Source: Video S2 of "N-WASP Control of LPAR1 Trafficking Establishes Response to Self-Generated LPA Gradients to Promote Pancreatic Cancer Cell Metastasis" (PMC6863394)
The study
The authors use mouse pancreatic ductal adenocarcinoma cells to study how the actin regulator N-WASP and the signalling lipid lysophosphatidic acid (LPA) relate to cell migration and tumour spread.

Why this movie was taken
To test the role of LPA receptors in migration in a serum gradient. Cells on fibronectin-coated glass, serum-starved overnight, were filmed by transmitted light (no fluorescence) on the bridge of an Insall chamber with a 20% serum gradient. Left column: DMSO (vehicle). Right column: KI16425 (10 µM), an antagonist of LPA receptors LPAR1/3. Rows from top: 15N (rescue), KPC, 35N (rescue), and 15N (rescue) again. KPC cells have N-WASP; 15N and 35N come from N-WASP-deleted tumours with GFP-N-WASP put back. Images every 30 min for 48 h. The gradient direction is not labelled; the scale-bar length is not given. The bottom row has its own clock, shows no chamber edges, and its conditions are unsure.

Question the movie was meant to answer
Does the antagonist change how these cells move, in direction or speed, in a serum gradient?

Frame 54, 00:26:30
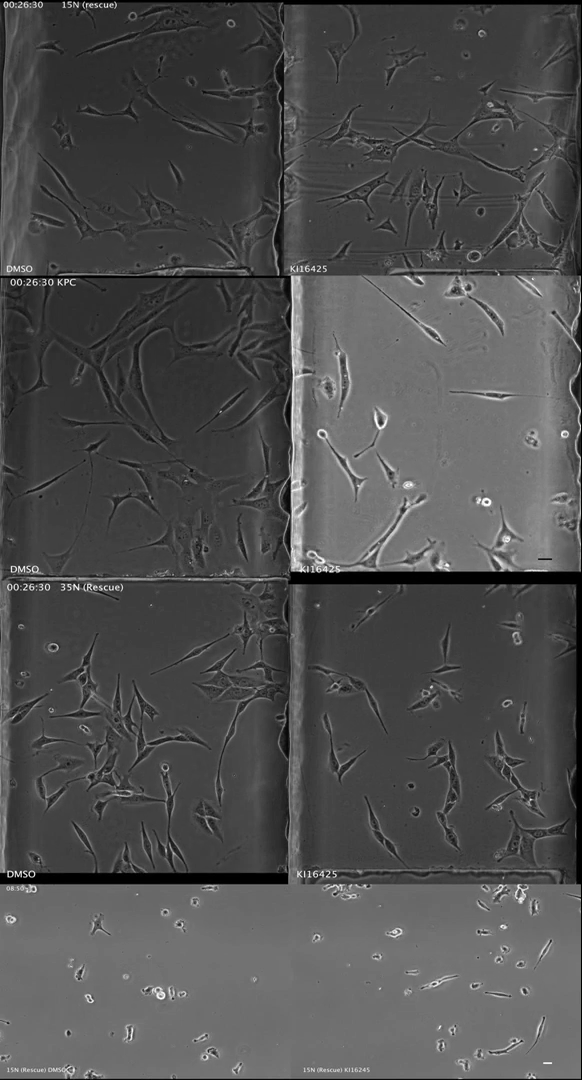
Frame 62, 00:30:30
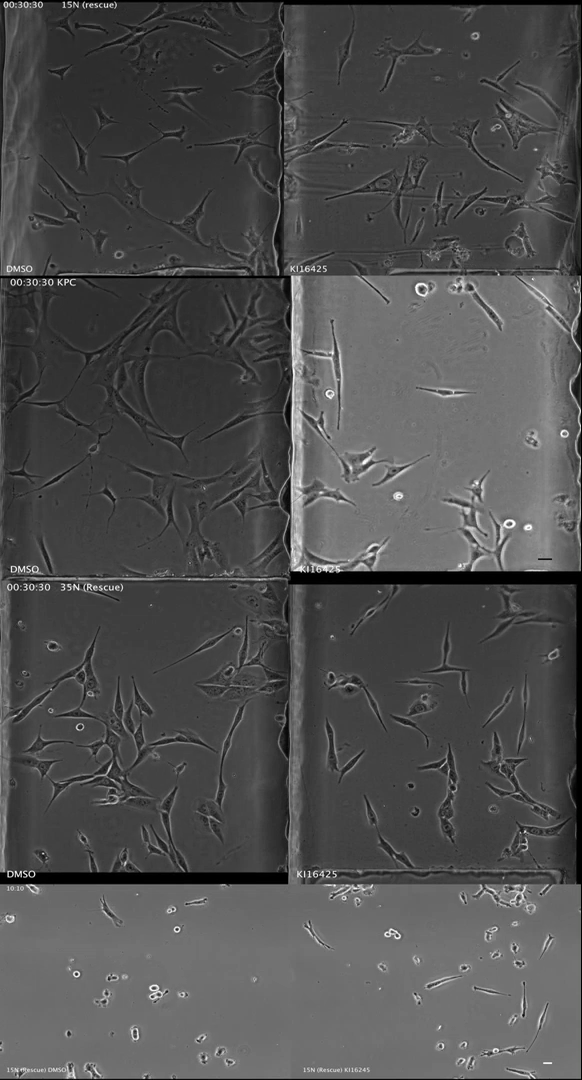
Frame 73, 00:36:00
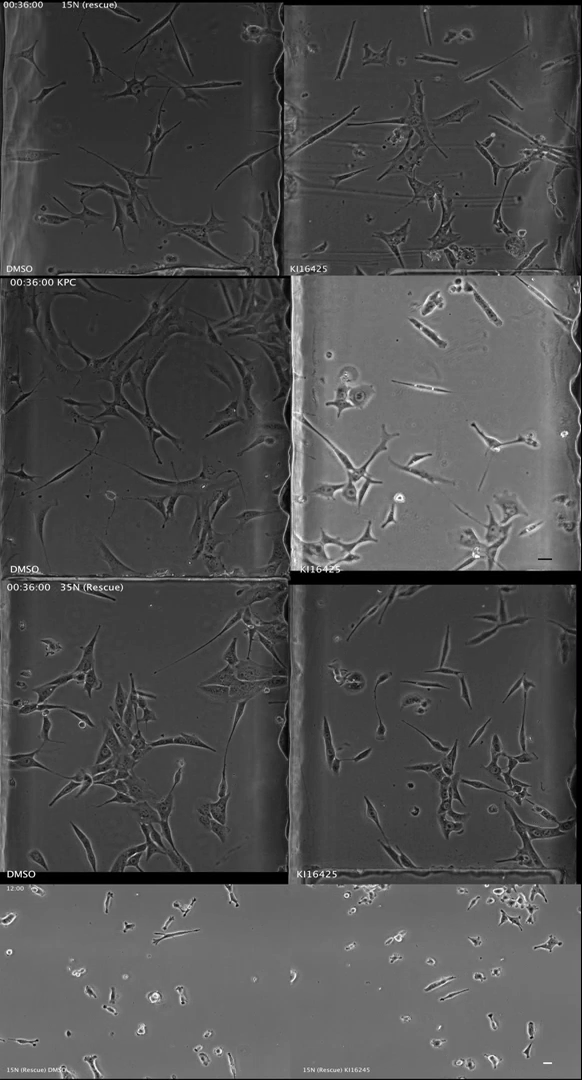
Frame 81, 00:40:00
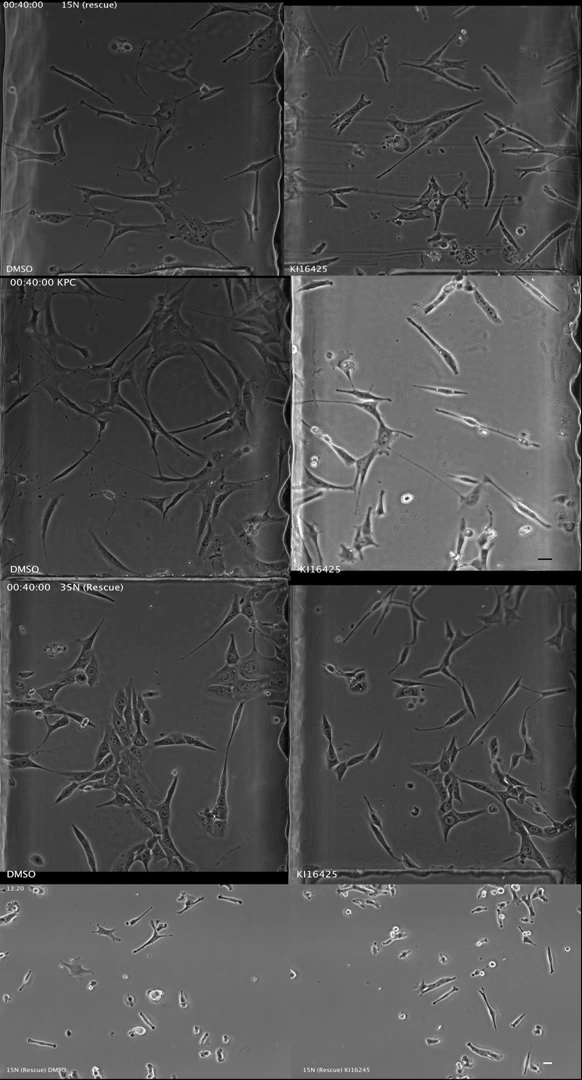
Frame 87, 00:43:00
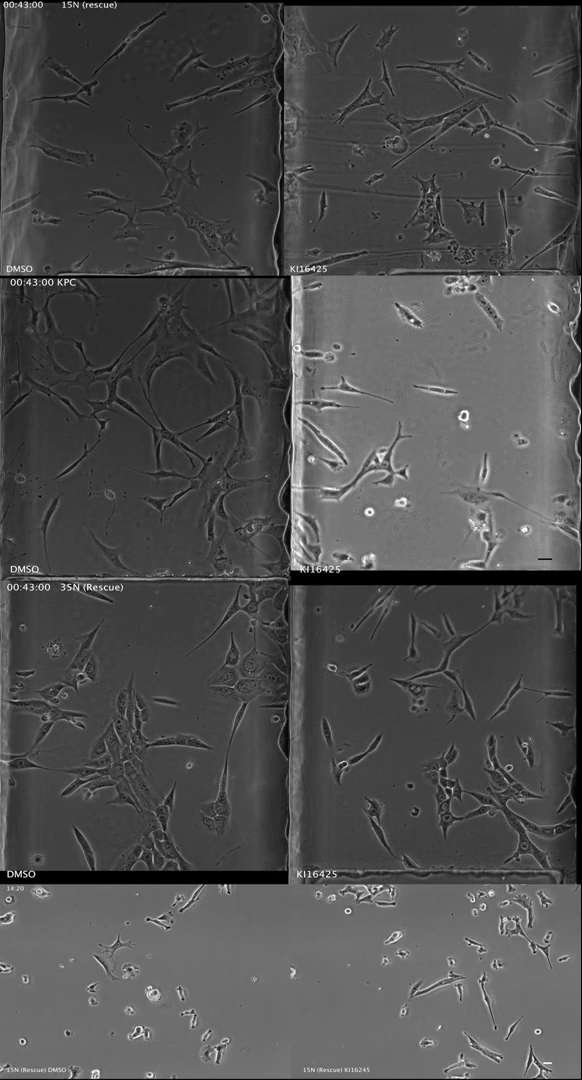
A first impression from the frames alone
Vehicle KPC cells line up end to end in a rounded ring around an empty space, slow down and do not fill it. Frames: cells curve into arcs by about 26 h, enclose most of the space by about 30 h, and leave it largely empty to 48 h, while travel falls strongly. Cells this motile would be expected to crawl into free fibronectin. Inference: candidates are a tension-bearing supracellular cable, nematic alignment, local repulsion or depleted attractant, or simply a patch of poor fibronectin. The parallel loss of edge-ward drift suggests contacts may override gradient reading.

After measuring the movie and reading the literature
Pancreatic cancer cells ring an empty round gap
In one of sixteen filmed fields, crawling pancreatic cancer cells joined end to end around a round patch of free surface that cells had used earlier, and it stayed empty for a day while the whole field, not just the ring, slowed down.

First, what is missing: this is one ring, in one of sixteen panels, with no repeat of vehicle KPC and no view of actin, junctions, force or fibronectin. Its cause is therefore inferred.

KPC cells begin as separate spindle-shaped crawlers. From about 24 h in the vehicle chamber they meet tip to tip, form a net, and outline one round space in the upper bridge. The first reader saw this correctly. The left arc appears at frames 47-51, the rim is nearly complete by about frame 60 and lasts to 48 h. Rim cells turn tangential: 0.09-0.20 before, 0.50-0.76 after. Because cells beside any empty spot may lie along it, I measured the same order round the largest gap of every panel: 0.53 here, 0.02-0.31 in the other fifteen on average, with one KPC siLPAR1 frame at 0.68.

The surface was usable. Cells covered part of the central disc in 31 of the first 42 frames and none of the last 55. Yet it was used less than most places early (5.6th percentile), so a weaker coat stays open, and rounded gaps over low fibronectin are published.

Several measurements speak against anything special. The gap is of ordinary size, and 6% of random layouts contain one as round. Brief round gaps occur in eight of fifteen other panels. What stands out is lasting: 51 frames at a loose roundness cut against at most nine elsewhere. At a stricter cut it is 19 against seven, and no greater than 15N siLPAR1 when counted in cell turnover (2.0 against 2.1). Slowing is field-wide, 0.30 to 0.11 in the rim and 0.35 to 0.11 far away, so the ring does not explain it. The gap does not shrink steadily, so a working purse-string is not shown.

The simplest account is a chance gap framed by linked elongated cells, rounded by edge tension, with cells following the rim until general slowing preserves it. Chance plus arrest without edge mechanics, and a weaker coat, are serious rivals. Whether contacts override gradient sensing cannot be told.

The paper's text, Figure 2 and Supplementary Figures 2 and 3 give tracks, directions and whole-run speeds, with no mention of the pattern. Its parts are known: contractile holes on fibronectin glass that steady as cells slow, tangential movement round gaps, and inward arcs under tension. It is a real single example of a known kind; replicate chambers on uniform, stained fibronectin with actin and myosin markers would decide.

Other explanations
1. Weaker fibronectin there (about 20%). For: early mean cover 0.089 against field 0.276, 5.6th percentile of same-size discs; share ever covered 11.5th percentile; MDCK cells leave rounded gaps over circular low-fibronectin spots (PMC7954790). Against: cells were in the disc in 31 of frames 1-42 and crawled across, so it is not non-adhesive. A weak coat is not excluded; needs fibronectin staining.
2. Chance gap plus general arrest, no special edge mechanics (about 20%). For: ordinary size, 6% chance roundness, brief round gaps in 8 of 15 other panels, field-wide slowing. Against: 51-frame persistence at the loose cut and turnover 7.4, and rim order above other panels' average; disc empty from frame 43 while change was still 0.18-0.27.
3. Local repulsion or LPA depletion inside (about 4%). For: these cells deplete LPA (Fig. 2E,F, S2e). Against: a small molecule should equalise across such a gap (inference); arc-bounded gaps also appear after LPAR1 knockdown, which is only partial (Fig. S3c).
4. Bubble, drift, encoding (about 1%). Against: checks. Caution: in 35N rescue of mmc2 a bubble shrank near a later arc.
5. Contacts overriding gradient reading: cannot be told here; attractant loss, crowding and ageing coincide.

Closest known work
Nearest: PMC10008632 (opened): smooth muscle cells on fibronectin-coated glass open holes by contraction; the hole steadies as cell speed falls and is a 'valley' of hill-and-valley culture. Same: contractile elongated cells, hole, speed drop. Differs: torn in a dense sheet, not enclosed by sparse migrating carcinoma cells.
PMC4799373 (opened): fibroblasts move tangentially round a circular gap with no continuous purse-string. Differs: cut 3D tissue that closes within 24 h.
PMC7954790 (opened): MDCK sheets leave rounded gaps over circular fibronectin gradients, closing more slowly. Differs: confluent epithelium, imposed gradient; it supports rival 1.
PMC8391736 (opened): near-circular inward cell edges over passivated areas, from line and surface tension. Differs: single cells, patterned.
PMC12527913 (opened): concave epithelial edges favour purse-string-like movement. Differs: epithelia.
PMC4309897, PMC13469578: abstracts only.
Left as new: only that sparse KPC cells assembled such a rim unprompted, once.

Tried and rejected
Hole area by mask closing: leaked through rim gaps, replaced by ray casting. Panel comparison first gave no output, rerun. Longest-empty-run as a rarity test: uninformative, since KPC KI16425, 35N and 35G panels keep discs empty for all 73 tested frames. Ring-specific slowing: rejected. Fully non-adhesive patch: rejected. Bubble: rejected for this panel. My roundness cut was set after seeing the ring, so I tested three cuts; the result weakens at the stricter ones. Micrometres not given: scale unknown.

